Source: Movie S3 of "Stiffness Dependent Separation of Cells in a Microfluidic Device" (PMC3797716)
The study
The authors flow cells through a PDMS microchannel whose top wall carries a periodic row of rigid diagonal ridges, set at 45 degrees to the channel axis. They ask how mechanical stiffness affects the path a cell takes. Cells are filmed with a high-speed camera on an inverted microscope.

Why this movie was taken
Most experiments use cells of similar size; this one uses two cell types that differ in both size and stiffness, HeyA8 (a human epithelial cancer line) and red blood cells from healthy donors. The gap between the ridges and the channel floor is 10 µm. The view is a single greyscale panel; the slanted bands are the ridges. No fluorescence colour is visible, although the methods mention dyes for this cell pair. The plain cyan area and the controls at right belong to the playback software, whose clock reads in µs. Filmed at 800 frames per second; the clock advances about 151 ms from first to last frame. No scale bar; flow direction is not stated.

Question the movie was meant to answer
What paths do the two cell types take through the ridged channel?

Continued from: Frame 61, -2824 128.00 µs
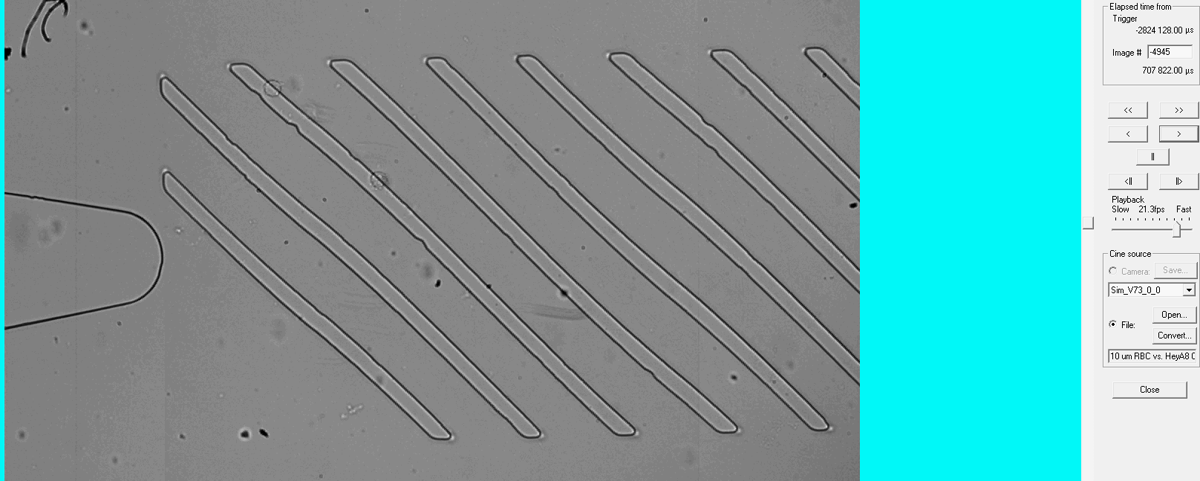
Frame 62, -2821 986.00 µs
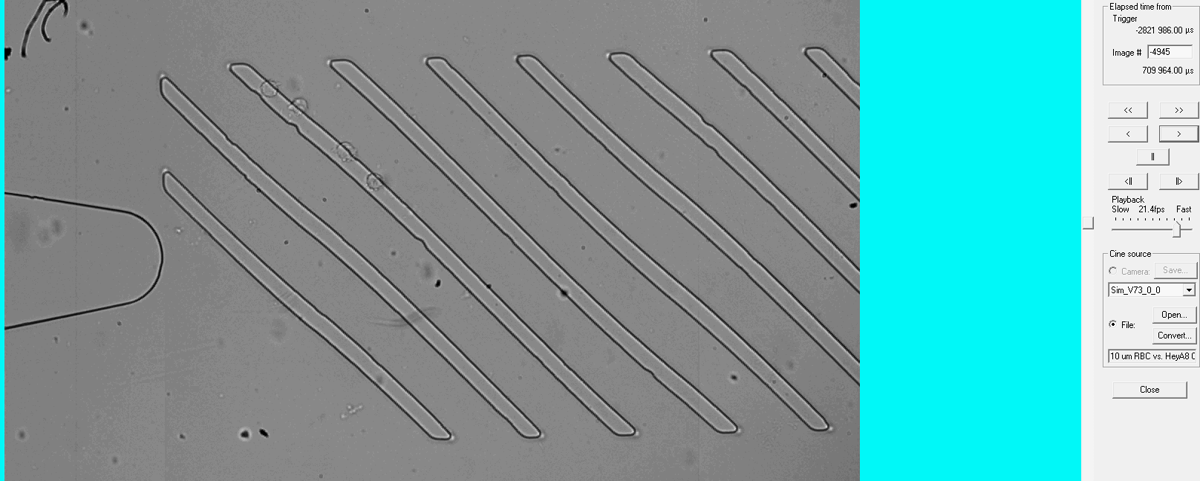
The shared ridge has gathered all four probable HeyA8 cells again: both recently released cells are now caught between the leader and the fourth cell, no more than about 2 ms after the first blurred hop. They lie at the upstream side with granular interiors, probably only beginning to flatten. The two earlier arrivals creep about a fifth of a diameter, nearly axially, at similar rates, so the contrast I drew between their speeds does not persist.

A streak, probably one or more red blood cells, covers roughly one and a half ridge spacings without arrest, if it is the same streak. Its blur records a bent path: over the ridge it tilts toward the ridge perpendicular, then straightens beyond, whereas in open space it previously tilted along the ridges toward their divider-side ends. That supports flow turning across the gap and partly back between ridges, steering deformable cells with little net lateral shift. The same flow could contribute to the large cells' hops, leaving elastic push-back unresolved.

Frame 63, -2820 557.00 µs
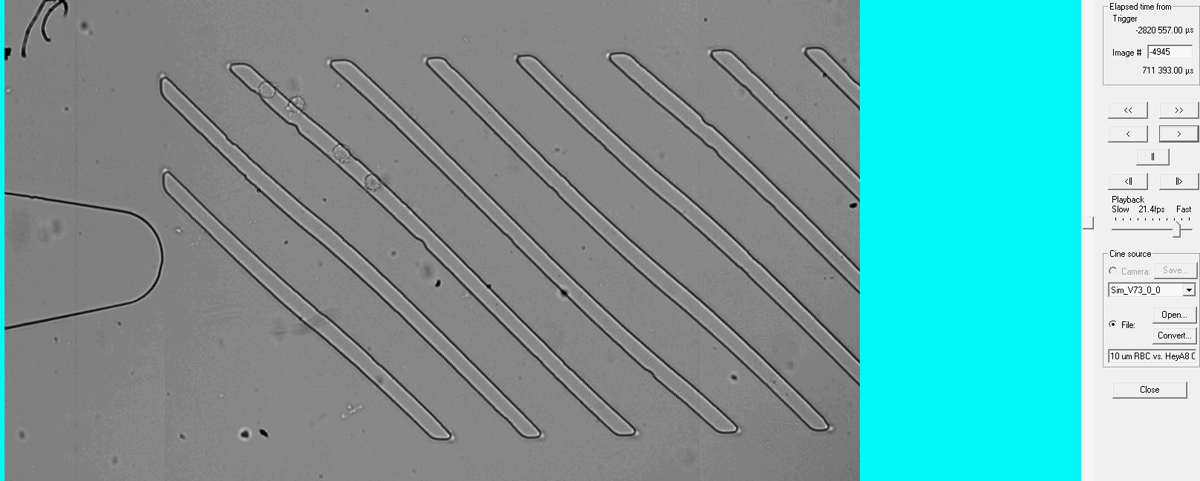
The probable HeyA8 cells are all in the slow squeeze: none releases, and over about 1.4 ms each moves at most about a quarter of its diameter. The two latest arrivals advance in different directions. The one beside the fourth cell moves furthest onto its ridge and tilts toward the ridge perpendicular, as flow turning across the gap would carry it. The one beside the leader, still granular, edges toward the divider-side ridge end. That is the direction elastic push-back at entry predicts, but the shift is only a small fraction of a diameter and could also come from local flow or the neighbouring cell.

The bent streak, probably one or more red blood cells, advances about one ridge spacing to the last ridge, again tilting toward the perpendicular over it with little net lateral shift. This supports flow steering deformable cells with little compression. A fainter streak has probably cleared that ridge, on the opposite side of the divider midline from the large cells. That fits divergent paths, though no large cell has yet reached an outlet.

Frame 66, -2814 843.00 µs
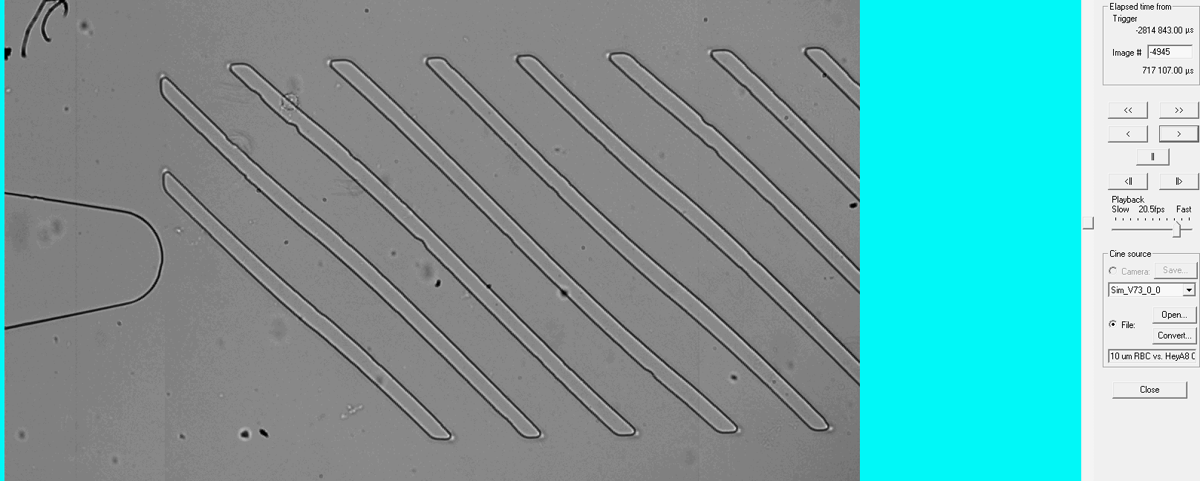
The probable HeyA8 cells release individually again, and the dwell of one cell changes from ridge to ridge. The cell beside the fourth cell flattens, loses its granular look and springs free first, after about 5 ms here against more than 18 ms on the previous ridge. Cell size and stiffness alone cannot explain that change, so local gap flow, orientation or incomplete shape recovery probably matters. During the squeeze this cell drifts slightly toward the ridge perpendicular. Its hop then carries it about a diameter toward the divider-side ridge ends, leaving it blurred at the next ridge within about 2 ms. The leader and fourth cell are now released too.

Only the granular cell stays held, near the upstream edge. It creeps about 0.4 of a diameter, with a small but steady shift toward the divider-side end. This strengthens the case for elastic push-back at entry, though sideways flow remains possible.

The strong streak, probably one or more red blood cells, clears the last ridge and enters the outlet opposite the large cells' side. It can be linked back nearly the whole length of the ridged region, about eight ridge spacings in roughly 11 ms, with no visible arrest and a steady drift away from the large cells.

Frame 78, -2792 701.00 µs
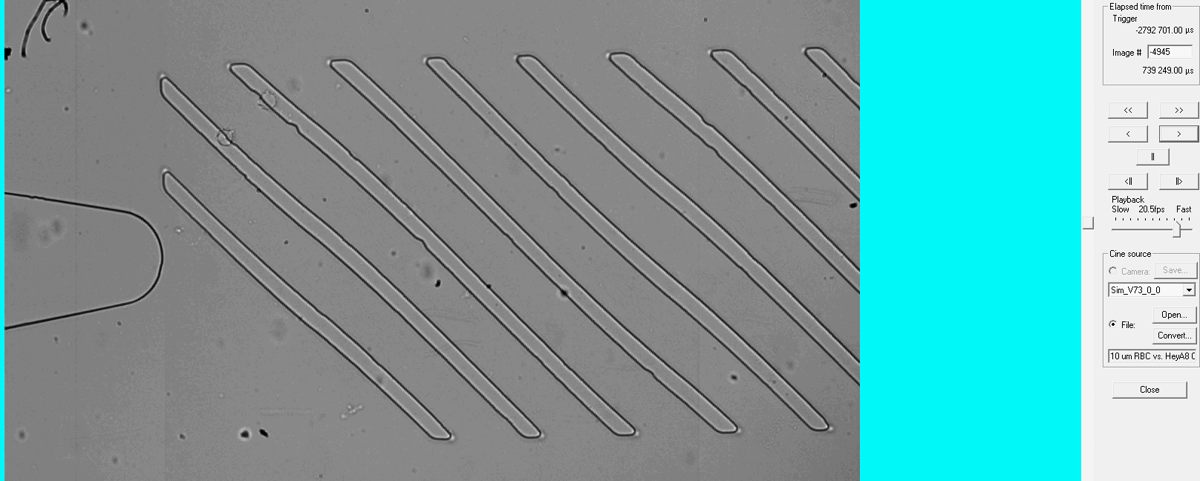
The first probable HeyA8 cells leave the ridges, and braking itself now shows deflection. The leader rounds the divider-side tip of the next ridge, bending over it without being caught. Within about 6 ms of being last seen held, it is a double-lined blur in the outlet on the large cells' side.

The other two released cells meet the same ridge farther from its tip. Each slides about one and a half diameters or slightly more, almost parallel to the upstream edge, toward the divider-side end, in about 4 to 6 ms. Only then does each turn onto the ridge and slow to a nearly axial creep. Elastic push-back at entry would produce this path, although flow along the ridge could help. My earlier view that sideways gain comes mainly in the open hops was therefore too narrow. The first of these to arrive springs free after roughly 13 to 15 ms and is next a blur inside the same outlet; the fourth cell is still creeping. The granular cell, still one ridge upstream, has squeezed for about 29 ms, growing smoother as it flattens, and is only now near its downstream edge.

A faint streak, probably a red blood cell, enters the outlet on the divider's opposite side, consistent with diverging paths.

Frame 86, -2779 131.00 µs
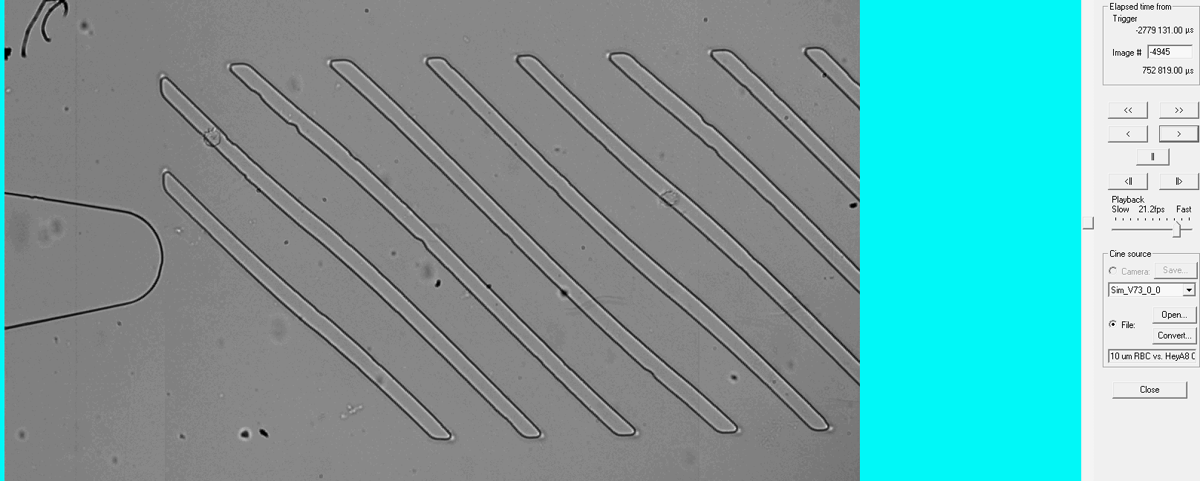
The system now shows how unevenly the ridges brake large cells. A new probable HeyA8 cell, arriving as a broad blur, is caught within about 2 ms. It creeps about half a diameter, tilting slightly toward the ridge perpendicular, and springs free after only about 3 to 6 ms. It is braked again roughly 2 ms later, with little lateral shift. Its outline is about a tenth narrower than that of the fourth cell, which moves less than a diameter in 13.6 ms on its final ridge. A narrower cell needs less flattening, so size could explain part of the contrast; stiffness and local gap flow also remain possible. The fourth cell shows internal texture again at its downstream edge, so smoothness is not a reliable sign of late flattening.

The formerly granular cell springs free, curves around the divider-side tip of the next ridge without being caught, and is in the outlet on the large cells' side about 4 ms after it was last seen held.

A pale, low-contrast round cell about as wide as the others crosses several ridges, each in roughly 3 ms with only a brief pause. It may be unusually soft or damaged; its identity is unknown. A bent streak, probably one or more red blood cells, crosses about one ridge spacing in 1.4 ms.

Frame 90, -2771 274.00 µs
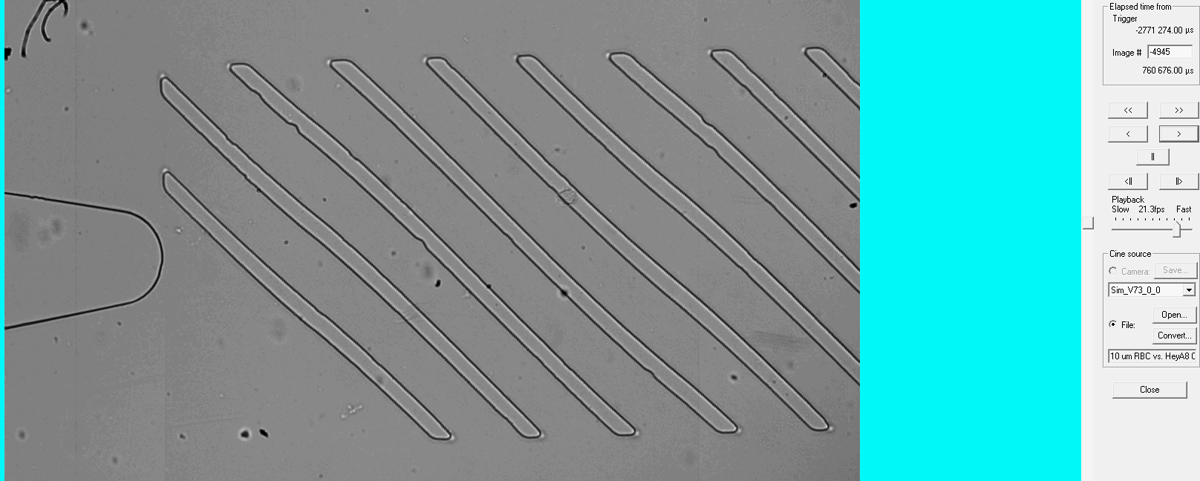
The system now shows where a large, probable HeyA8 cell goes after its final squeeze. The fourth cell creeps past the downstream edge of its ridge and springs free within about 2 ms. It is a multi-line blur beyond the ridge, then about 2 ms later a similar blur inside the outlet on the large cells' side. The last ridge ends short of its path, so nothing brakes it again. In the same interval a faint streak, probably a red blood cell, enters the opposite outlet, so here the two cell types do part.

The newer cell leaves its ridge after a short dwell, hops, and is caught at the next. There it advances about 0.7 diameter in 3.6 ms, nearly axially, its outline sharpening as it probably flattens. Its half-diameter hop toward the divider-side ends roughly cancels its earlier drift, so fast transit brings little net deflection.

The pale round cell crosses another ridge after a brief pause and approaches the last one near the divider. A compact bent streak, probably one or more red blood cells, covers about one ridge spacing per 2.1 ms, slower than the streaks that need 1.4 ms, so it may be slightly hindered though never arrested. A broader arriving blur remains unidentified.

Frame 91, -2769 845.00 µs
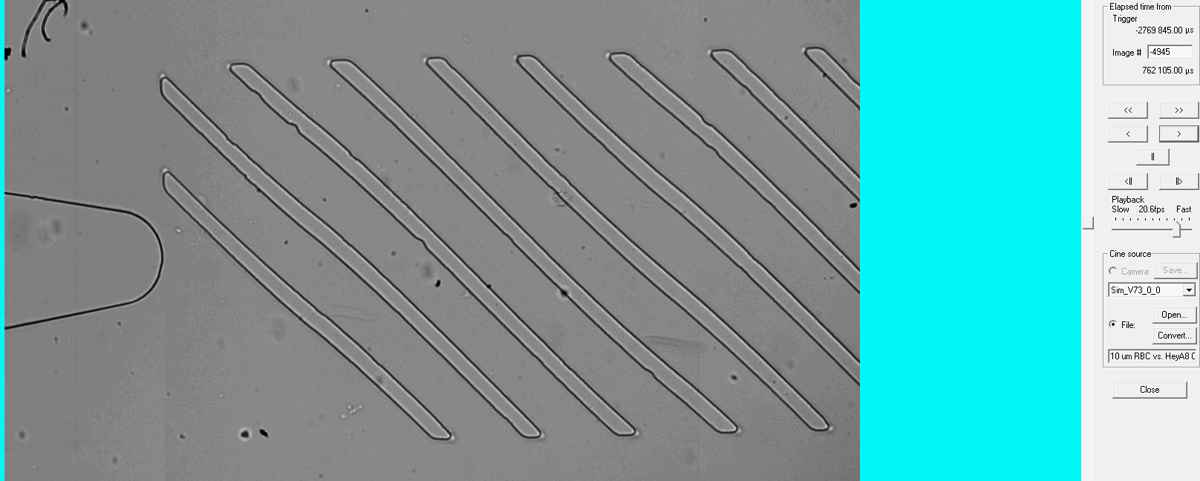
The probable HeyA8 cell is finishing its squeeze while smaller cells are carried past almost unhindered. It advances just under half a diameter in 1.4 ms, tilting slightly toward the ridge perpendicular, and now straddles its downstream edge. Its outline has become smeared and multi-lined, so it may be starting to spring free as part of it leaves the 10 µm gap, although it has not yet hopped.

A faint streak, probably a red blood cell, approaches at nearly the same lateral position and covers about one ridge spacing in that time, more than ten times as far. Slow flow along that line therefore cannot account for the large cell's braking; resistance to compression probably does.

The pale round cell reaches the last ridge and is slowed sharply at its upstream edge, where it becomes clearly outlined for the first time. It crossed earlier ridges with brief pauses, so the brake here may be stronger, or the flow weaker close to the divider.

The broad blur I left unidentified crosses a ridge without arrest, so it is probably several red blood cells travelling together. It bends toward the divider-side ridge ends in open space, with almost no net lateral shift. Upstream, the two cell types still differ more in transit than in path.

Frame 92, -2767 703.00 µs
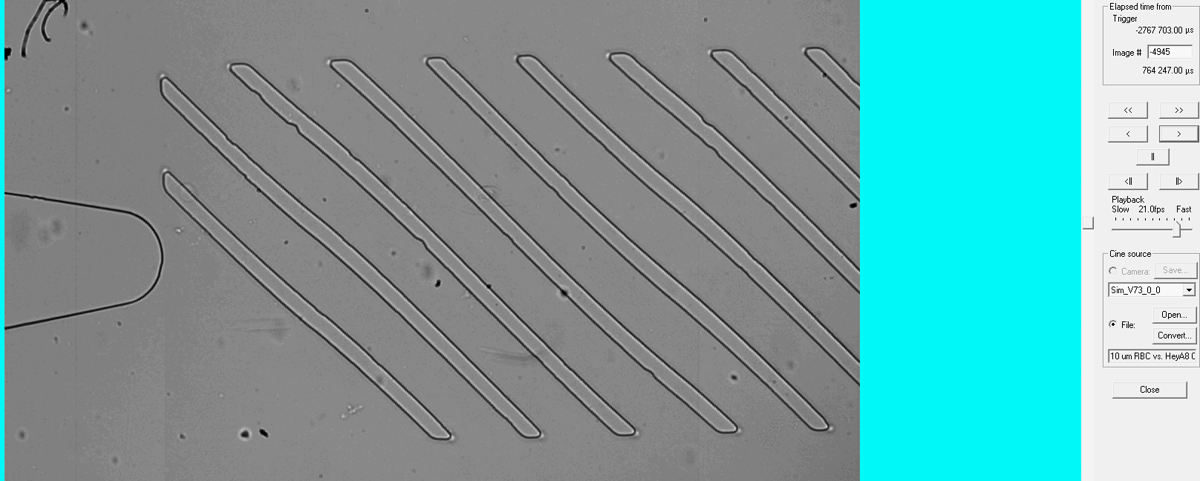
The probable HeyA8 cell now completes the release that its multi-lined outline hinted at. Within about 2.1 ms it leaves its downstream edge, crosses the open space and reaches the upstream edge of the next ridge, having crept less than half a diameter in the previous 1.4 ms. Drag drives it freely once it no longer has to be flattened. Its outline is still smeared, so I cannot tell whether it has been braked again. The hop carries it only about half a diameter toward the divider-side ridge ends, roughly undoing its drift while squeezing.

The pale round cell slides about a diameter almost parallel to the last ridge's upstream edge, toward its divider-side end, instead of crossing. Elastic push-back at entry would do this, but flow parting around the divider could help.

The broad blur, probably several red blood cells, covers about one and a half ridge spacings without arrest. It tilts toward the perpendicular over the ridge and back beyond it, drifting slightly away from the large cells' side, as flow steering would produce. A second faint streak, probably a red blood cell, clears the last ridge on the opposite side of the divider midline from the large cells, again favouring separate exits.

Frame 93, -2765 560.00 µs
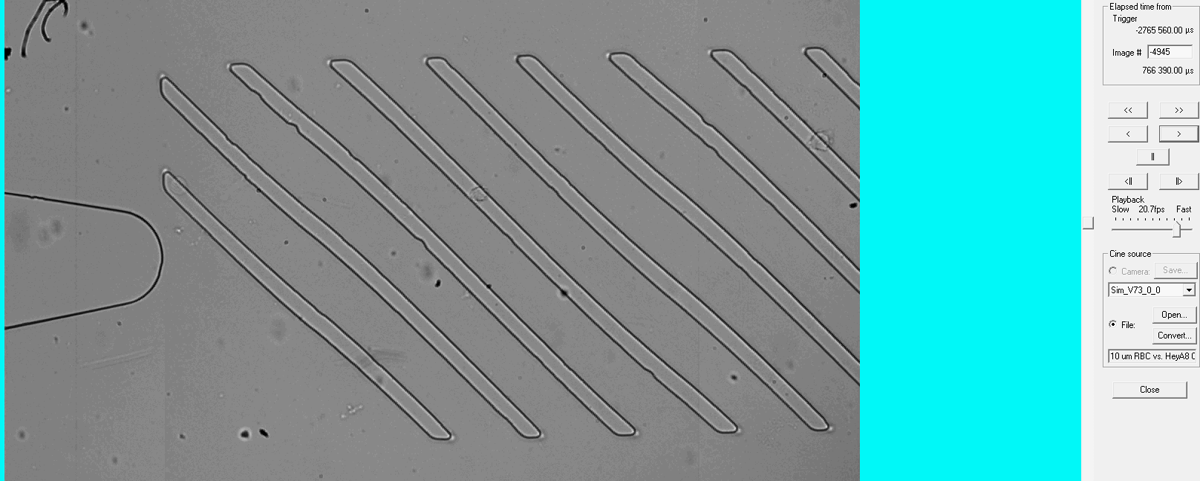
The probable HeyA8 cell is back in its squeeze: after hopping a ridge spacing in about 2 ms, it advances only about half a diameter in the next 2.1 ms, almost axially, and sits on the ridge. Its outline is again round and sharp, with visible internal texture, so the uncertainty I left about braking is resolved. Deformation in the 10 µm gap is probably again resisting drag. Another large, granular cell, absent before and a little broader than the rest, now appears sharply at a ridge further upstream, probably just caught. The pale round cell moves another half diameter along the last ridge and is nearly at its divider-side tip, still not across, so it has been steered toward the large cells' outlet without entering it yet.

The broad blur, probably several red blood cells, covers roughly one and a half ridge spacings and reaches the last ridge without arrest or net lateral shift. A fainter streak has probably passed close beside the held HeyA8 cell, again arguing against slow local flow as the brake. Ahead, the faint streak that had cleared the last ridge now lies in the outlet opposite the large cells' side, as earlier streaks did, though identity and linkage remain tentative.

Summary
Flow drives suspended cells toward the divider through 10 µm gaps beneath slanted ridges. Large round cells, probably HeyA8, must flatten to enter. Resistance from their cortex, cytoplasm and nucleus probably offsets much of the drag, so they creep across each ridge, spring free, and reach the next within about 2–6 ms. This cycle was established by clock -2896 ms. By -2863 ms a pair had separated because its members took different times to cross. Around -2839 to -2821 ms cells regrouped on shared ridges but left out of arrival order. Between about -2815 and -2805 ms two cells each slid roughly one and a half diameters along a ridge edge before creeping across. Four large cells then reached the outlet on their own side, near -2811, -2798, -2786 and -2773 ms; two of them rounded a ridge tip without being caught. Streaks, probably red blood cells, passed throughout at about one ridge spacing per 1.4–2 ms with no visible arrest, bending over ridges and partly back beyond them. A pale round cell of unknown identity passed most ridges with brief pauses, then slid along the last one after -2770 ms. At -2766 ms one squeeze was still under way and another large cell had arrived.

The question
The movie largely answers this. Probable HeyA8 cells take halting paths: the four followed to an outlet gained roughly 2–3 diameters toward the divider-side ridge ends over five or six ridges, unevenly, and all left on that side. Probable red blood cells run continuously and near-axially, drifting slightly the other way; the clearest crossed about eight ridge spacings in roughly 11 ms and entered the opposite outlet at -2817 ms. The fourth large cell needed about 100 ms from first sight to outlet. Sorting is incomplete, however: most streaks seen in the outlets take the opposite one, but at least seven enter the large cells' side, for example at -2898, -2883 and -2829 ms, apparently those already travelling in that lane or near the middle. Identities rest on size and shape and some streak links are tentative. Starting lane, size and stiffness effects cannot be separated. In a related ridged device, stiffer cells were pushed along the ridges while softer ones followed the circulating flow (PMC5435733).

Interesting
1. One tracked cell seemed to spend over 18 ms on one ridge and about 5 ms on the next. Orientation, nuclear position, incomplete shape recovery or local gap height could matter. I am moderately confident of the change, not its cause. Test: label nuclei, track single cells at higher frame rates, and compare rigid or elastic beads on the same ridges.

2. The pale round cell is about as wide as the HeyA8 cells but crossed ridges in about 3 ms, until the last ridge turned it along its edge. It may be a damaged or unusually soft cell. I am confident of the path, not of what it is. Test: add a viability dye and compare dwell with membrane integrity.

3. Lateral gain was uneven: sometimes along a ridge edge, sometimes during hops, sometimes absent or reversed. The fourth cell gained almost nothing until its final ridge, then nearly three diameters in the hop and slide there. Elastic push-back and ridge-guided flow may both steer cells. I am sure of the unevenness, unsure of the mechanism. Test: map flow with small tracer beads, then compare size-matched cells softened by actin disruption.

